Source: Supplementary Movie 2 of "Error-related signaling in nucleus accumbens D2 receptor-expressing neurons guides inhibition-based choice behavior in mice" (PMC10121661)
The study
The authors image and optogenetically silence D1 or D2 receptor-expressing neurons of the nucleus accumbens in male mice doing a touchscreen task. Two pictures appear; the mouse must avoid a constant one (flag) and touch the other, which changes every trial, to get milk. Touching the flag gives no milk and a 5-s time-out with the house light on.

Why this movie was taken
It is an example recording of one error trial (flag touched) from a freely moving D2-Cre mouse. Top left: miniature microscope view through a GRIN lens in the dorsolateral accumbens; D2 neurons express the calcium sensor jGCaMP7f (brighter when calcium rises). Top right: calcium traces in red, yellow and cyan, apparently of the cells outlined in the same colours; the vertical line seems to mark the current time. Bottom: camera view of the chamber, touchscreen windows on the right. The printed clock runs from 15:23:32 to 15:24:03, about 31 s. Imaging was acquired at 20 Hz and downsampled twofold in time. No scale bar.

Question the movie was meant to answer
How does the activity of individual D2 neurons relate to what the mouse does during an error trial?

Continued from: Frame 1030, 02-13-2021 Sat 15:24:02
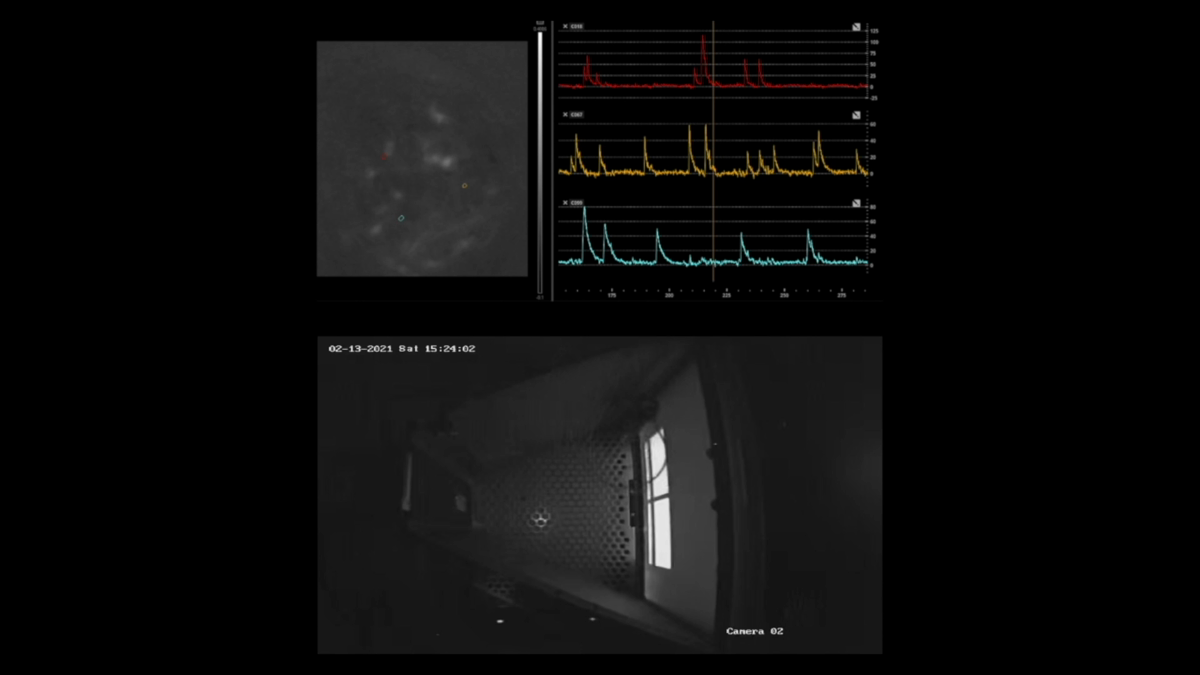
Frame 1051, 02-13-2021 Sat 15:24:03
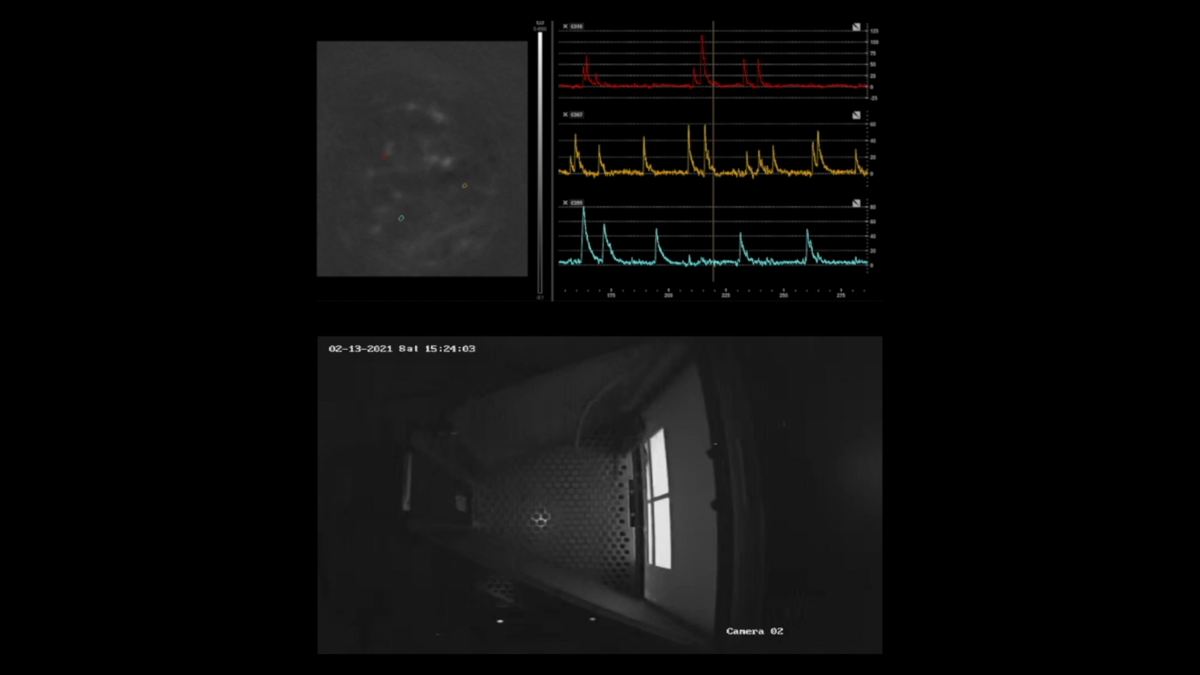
The D2 population keeps settling, yet it recruits one more cell as the mouse shifts its posture in the screen-side corner. The central pair and the patches near the cyan-outlined neuron dim, as expected when bursts end and calcium is cleared. Meanwhile a neuron beside the bright cell farther out lights up from about 15:24:02.6. Its rise against falling neighbours points to fresh excitatory input rather than a whole-field brightness change.

A thin curve along the side wall, probably the tail, becomes clearer late in 15:24:02. The cable then leaves the window and a dark bulk edges over the floor, suggesting that the mouse is turning or dropping down within the corner. The new cell begins to brighten just before the cable leaves, so input for preparing this movement could drive it.

All three outlined cells stay at baseline, so this movement does not recruit them. Across the trial, different subsets clustered around the cue, head movement, approach, choice and withdrawal; the error trial alone cannot separate movement from outcome signals.

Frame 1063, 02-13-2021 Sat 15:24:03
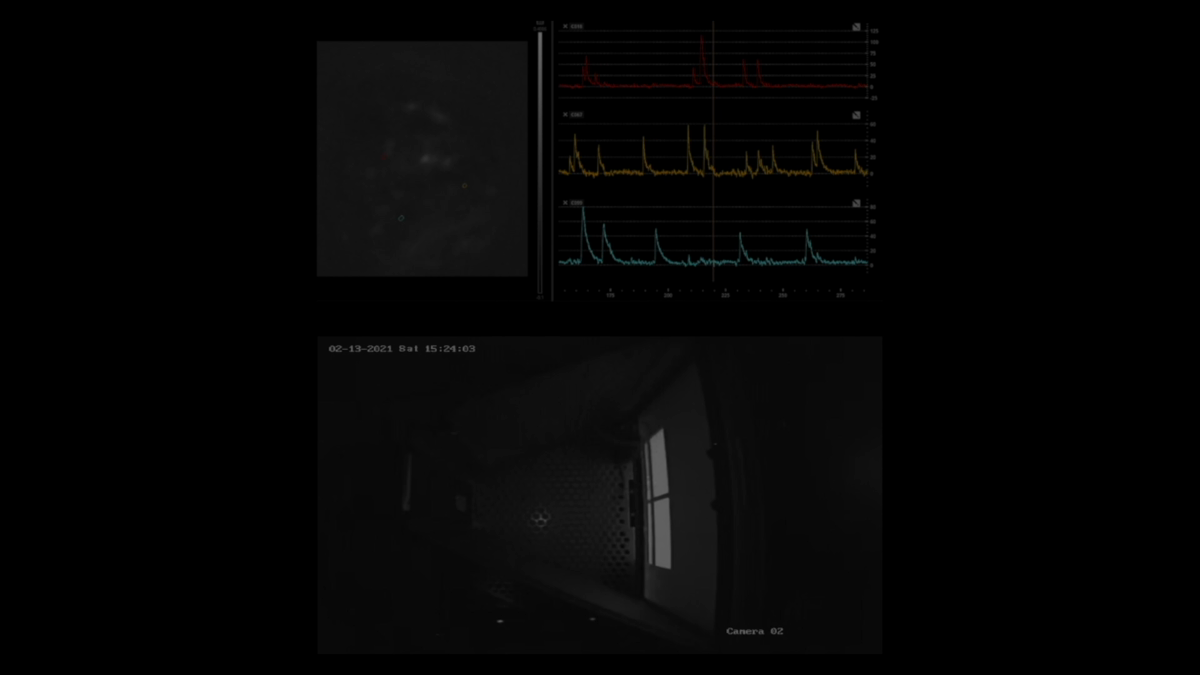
One D2 neuron bursts afresh in the movie's last fraction of a second. The whole picture, including the clock, fades out, so the overall dimming is not a loss of calcium. Against that fade, the weaker cell of the central pair more than doubles in displayed brightness while its partner dims along with everything else. A fade cannot brighten a cell, so this neuron has received new burst-driving input. In the farther-out pair, the recently lit cell falls less than the fade predicts and now slightly exceeds its partner, which only follows the fade; it is probably still active.

Meanwhile the thin curve along the side wall disappears into the dark and something bright appears at the near edge of the closest window, probably the implant or cable. The mouse therefore seems to be turning toward the screen again, and input for this movement could drive the burst.

All three outlined cells stay at baseline. Their traces show rises within a few seconds of one another later in the recording. The cyan-traced cell also burst right after the touch in the correct trial recorded earlier in this session. Its near silence here therefore reflects this trial's input, probably the missing reward, not an inability to fire.

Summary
D2 neurons of the dorsolateral accumbens, probably mostly spiny neurons, stay quiet until converging glutamate input drives bursts; known Gi-coupled D2 signalling restrains them. Here jGCaMP7f shows bursts in changing subsets.

From 15:23:32 to 15:23:37 only single unoutlined cells light up. Patches appear within a second of the cue label, then a broad wave including the yellow-outlined neuron peaks at 15:23:42.5, as the mouse draws its head back at the rear wall and before it turns. Another group, with the red-outlined neuron rising modestly, peaks during 15:23:46, just before the run to the screen. Other cells join as the mouse switches windows at 15:23:50 and touches the flag, and some keep brightening through the touch.

The house light recruits no new cell at once. The red-outlined neuron's large burst starts about 1.1 s later, 0.2 s after head withdrawal becomes visible, amid wide recruitment. A second broad wave, with the yellow-outlined neuron, begins half a second before the light goes off at 15:23:55. Activity then passes among a few cells until the end, while the cyan-outlined neuron stays almost silent throughout.

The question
Individual D2 neurons burst at different moments, clustering around the cue and head movement, starting the approach, the choice, and the period after the error. The frames at 15:23:38-42, 15:23:46, 15:23:50-51, 15:23:52-54 and 15:23:55 show this. The correct trial recorded in the same session, with its touch 43 s earlier, shows the same cells and gives a comparison.

The red-outlined neuron is the best candidate for error-related activity. It bursts strongly after the error, yet stays at baseline through the approach, touch, turn from the screen and reward of the correct trial. It is not purely an error cell, since it also rose modestly before this trial's approach. The cyan-outlined neuron does the opposite: it bursts within half a second of the correct touch and is nearly silent here, so it may signal reward or its cues. The yellow-outlined neuron bursts 2-4 s after the cue in both trials, with the head drawn back at the rear wall, and again late in the time-out, so it is not outcome-specific. One trial of each kind cannot exclude house light, tray light or differing movements as causes.

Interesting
1. Cells with opposite outcome preference lie in one small field. The red-outlined neuron's trace reaches about 110 units after the error but about 40 before the approach. Its burst starts about a second after feedback, within the 0.5-2 s span of a dopamine dip after an unexpected missing reward, which is known to strengthen active inputs onto D2 spiny neurons (PMC8483376). Such a burst could therefore mark the flag for avoidance, in line with the need for accumbens core D2 neurons to suppress responses to cues that no longer pay (PMC9275008). The trial difference is clear; the mechanism is speculative. Compare many correct and error trials with matched turns and a dopamine sensor, and present house light alone.

2. The second broad wave begins 4.5 s into a 5.0 s time-out. It could reflect anticipation of the time-out's end, or reorienting. The order is certain, anticipation is speculative. Vary the time-out's length and see whether the wave follows elapsed time, light-off or head movement.

3. The red-outlined neuron has different partners in its two bursts. Most neighbours that fire with it before the approach join weakly or not at all after the error, while other cells beside it light up then, and one of these fires again at 15:23:57 without it. Membership of local groups may therefore be flexible, set by shared input and perhaps lateral inhibition. I am moderately sure, as out-of-focus light could mix cells. Extract all cells, test pairwise correlations across many trials, and confirm with two-photon imaging.

